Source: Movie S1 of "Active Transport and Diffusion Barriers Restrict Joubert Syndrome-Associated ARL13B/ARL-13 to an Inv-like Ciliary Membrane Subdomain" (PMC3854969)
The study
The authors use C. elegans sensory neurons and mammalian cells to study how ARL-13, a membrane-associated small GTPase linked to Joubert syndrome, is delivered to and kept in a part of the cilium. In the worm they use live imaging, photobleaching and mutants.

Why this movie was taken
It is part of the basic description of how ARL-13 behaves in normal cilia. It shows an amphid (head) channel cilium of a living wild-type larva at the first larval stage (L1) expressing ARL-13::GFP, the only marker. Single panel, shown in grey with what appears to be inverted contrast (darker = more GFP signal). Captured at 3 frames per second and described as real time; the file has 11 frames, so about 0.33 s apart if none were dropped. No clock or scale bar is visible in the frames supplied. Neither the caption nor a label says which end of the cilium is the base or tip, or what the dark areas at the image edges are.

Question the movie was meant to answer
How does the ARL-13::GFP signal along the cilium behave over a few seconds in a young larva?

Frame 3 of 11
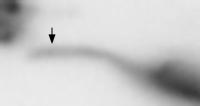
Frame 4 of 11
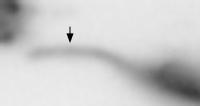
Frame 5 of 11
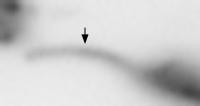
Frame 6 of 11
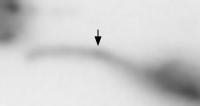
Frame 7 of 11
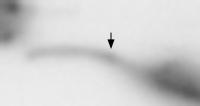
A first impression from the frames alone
A small share of ARL-13 probably makes one directed, IFT-like run through a mostly diffuse membrane pool. The frames show a weak dense patch under or near the authors' arrow for several successive steps toward the strongly labelled region, clearest in frames 5-7. In the close-ups of frames 5, 6 and 7 the dense spot lies further along each time. Worm IFT trains move in one direction at a near-steady pace, whereas diffusion would spread an excess both ways. The inference is that ARL-13 in an L1 cilium can ride trains as a minor fraction. The run is single, low in contrast, and cued by an arrow, and no IFT marker is present.

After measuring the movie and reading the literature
A ciliary protein patch glides toward cilium base
In one young worm's sensory cilium, one faint patch of the protein ARL-13 can be followed toward the base for three video frames, a movement the authors already show and interpret as train-like transport, although their arrows follow it further than the pixels do.

ARL-13 is a lipid-anchored GTPase in the membrane of worm sensory cilia. The question is whether some of it rides the motor-driven trains of intraflagellar transport. The tests that would settle this, a train marker and motor mutants in L1 larvae, are absent from this movie and cannot be run here.

What is seen is one run in one cilium. After correcting for bleaching and using the side away from the arrows, an excess of about 20% lies at 60, 71 and 81-82 px in frames 5, 6 and 7, without broadening. A search blind to arrow and direction picks this as the strongest track; frame-order shuffles reach it in about 1-4% of trials, depending on strip and length. The image does not drift.

Several measurements go against the longer run of frames 3-8. Frame 3 has two bumps, only one under the arrow. Frame 4 is nearly empty. In frame 8 the patch is still at 81-84 px and fading, while the arrow stands at 97 px. An equally strong patch with no arrow appears in frame 10. So 3 of 6 arrowed frames support the movement, and the ends of the run rest on the arrows. The search reliably finds only strong runs (31 of 40 at 20%, 12 of 40 at 15%), so it says little about weaker traffic in either direction.

Two equal steps without spreading fit directed movement better than diffusion, but chance remains a serious rival at about one in five. That the carrier is a transport train, and that the remaining signal is diffusing, are inferences from the paper, not from this clip.

The paper already reports all of it. It describes bidirectional ARL-13 particles in young larvae, concludes that a proportion behaves as transport cargo, and suggests that diffusion dominates with age. Fig. 1F shows what appear to be frames 4-7 of this movie, labelled retrograde, beside a kymograph of runs in both directions. Figs 4, 6 and S1 add FRAP and a model, but no motility data. Mostly diffusing membrane proteins with a small directed share are also known for OCR-2 and for SSTR3 and Smo.

One loose end: by the Fig. 1F bar and 3 frames per second, the arrowheads move at about 2.7 um/s and the patch at about 2.1 um/s, above published retrograde speeds of 1.1-1.7 um/s. A scale or timing error is likely, though unproven.

Verdict: a real but thin observation, already the authors' own result.

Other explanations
1. Chance succession of unrelated fluctuations, made convincing by the arrow: about 0.2. For: p 0.01-0.04, similar patch in frame 10, nearly empty frame 4, stall in frame 8. Against: equal steps, height and width in three successive frames. 
2. Diffusing excess: about 0.04. Against: 22 px shift in two frames with no broadening (19, 21, 17 px) or loss of height; redistribution by FRAP in phasmid cilia takes a half-time of 124 s. For: only three frames, and fading follows in frame 8. 
3. Focus change or an object in a neighbouring cilium of the amphid bundle: about 0.05. Against: drift at most 0.04 px and smooth bleaching. The process is 12.5 px wide, so more than one cilium cannot be excluded. 
4. Compression artefact around the arrow: about 0.01 for frames 5-7, because the patch is in the half away from the arrow. It may account for the small 5 px bump in frame 4, which is weaker away from the arrow.

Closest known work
PMC3854969 (opened): the source and nearest result; same movie, same observation, same interpretation. What is left as new: only the check that the run is measurable in 3 of 6 arrowed frames, and the scale query. 
PMC9300729 (opened): worm OCR-2, mostly diffusion with a small directed fraction along the cilium, both directions; another protein, by single-molecule tracking. 
PMC3736543 (opened): mammalian SSTR3 and Smo mostly diffuse, with short directed periods, under a third of the time; other proteins and cells. 
PMC3112216 (opened): retrograde IFT 1.1-1.35 um/s. PMC5331336 (opened): IFT-dynein trains about 1.7 um/s. 
PMC4263411 (opened): ARL-13::GFP in the proximal cilium; no motility in the passages read. 
PMC2845074 and PMC2886347 (tried, not available).

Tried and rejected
Steady flow along the cilium: no consistent frame-to-frame displacement (best mean lag -3 px, r = 0.42). Further runs in frames 1-4 or 8-11: best scores 0.08 and 0.121, within the null range, with low sensitivity to weak runs. True pixel size from the power spectrum: no clear cutoff. Movies S10 and S12 as repeats or negatives: sampling too slow. My first wording that the patch keeps its shape was untested; width has now been measured.

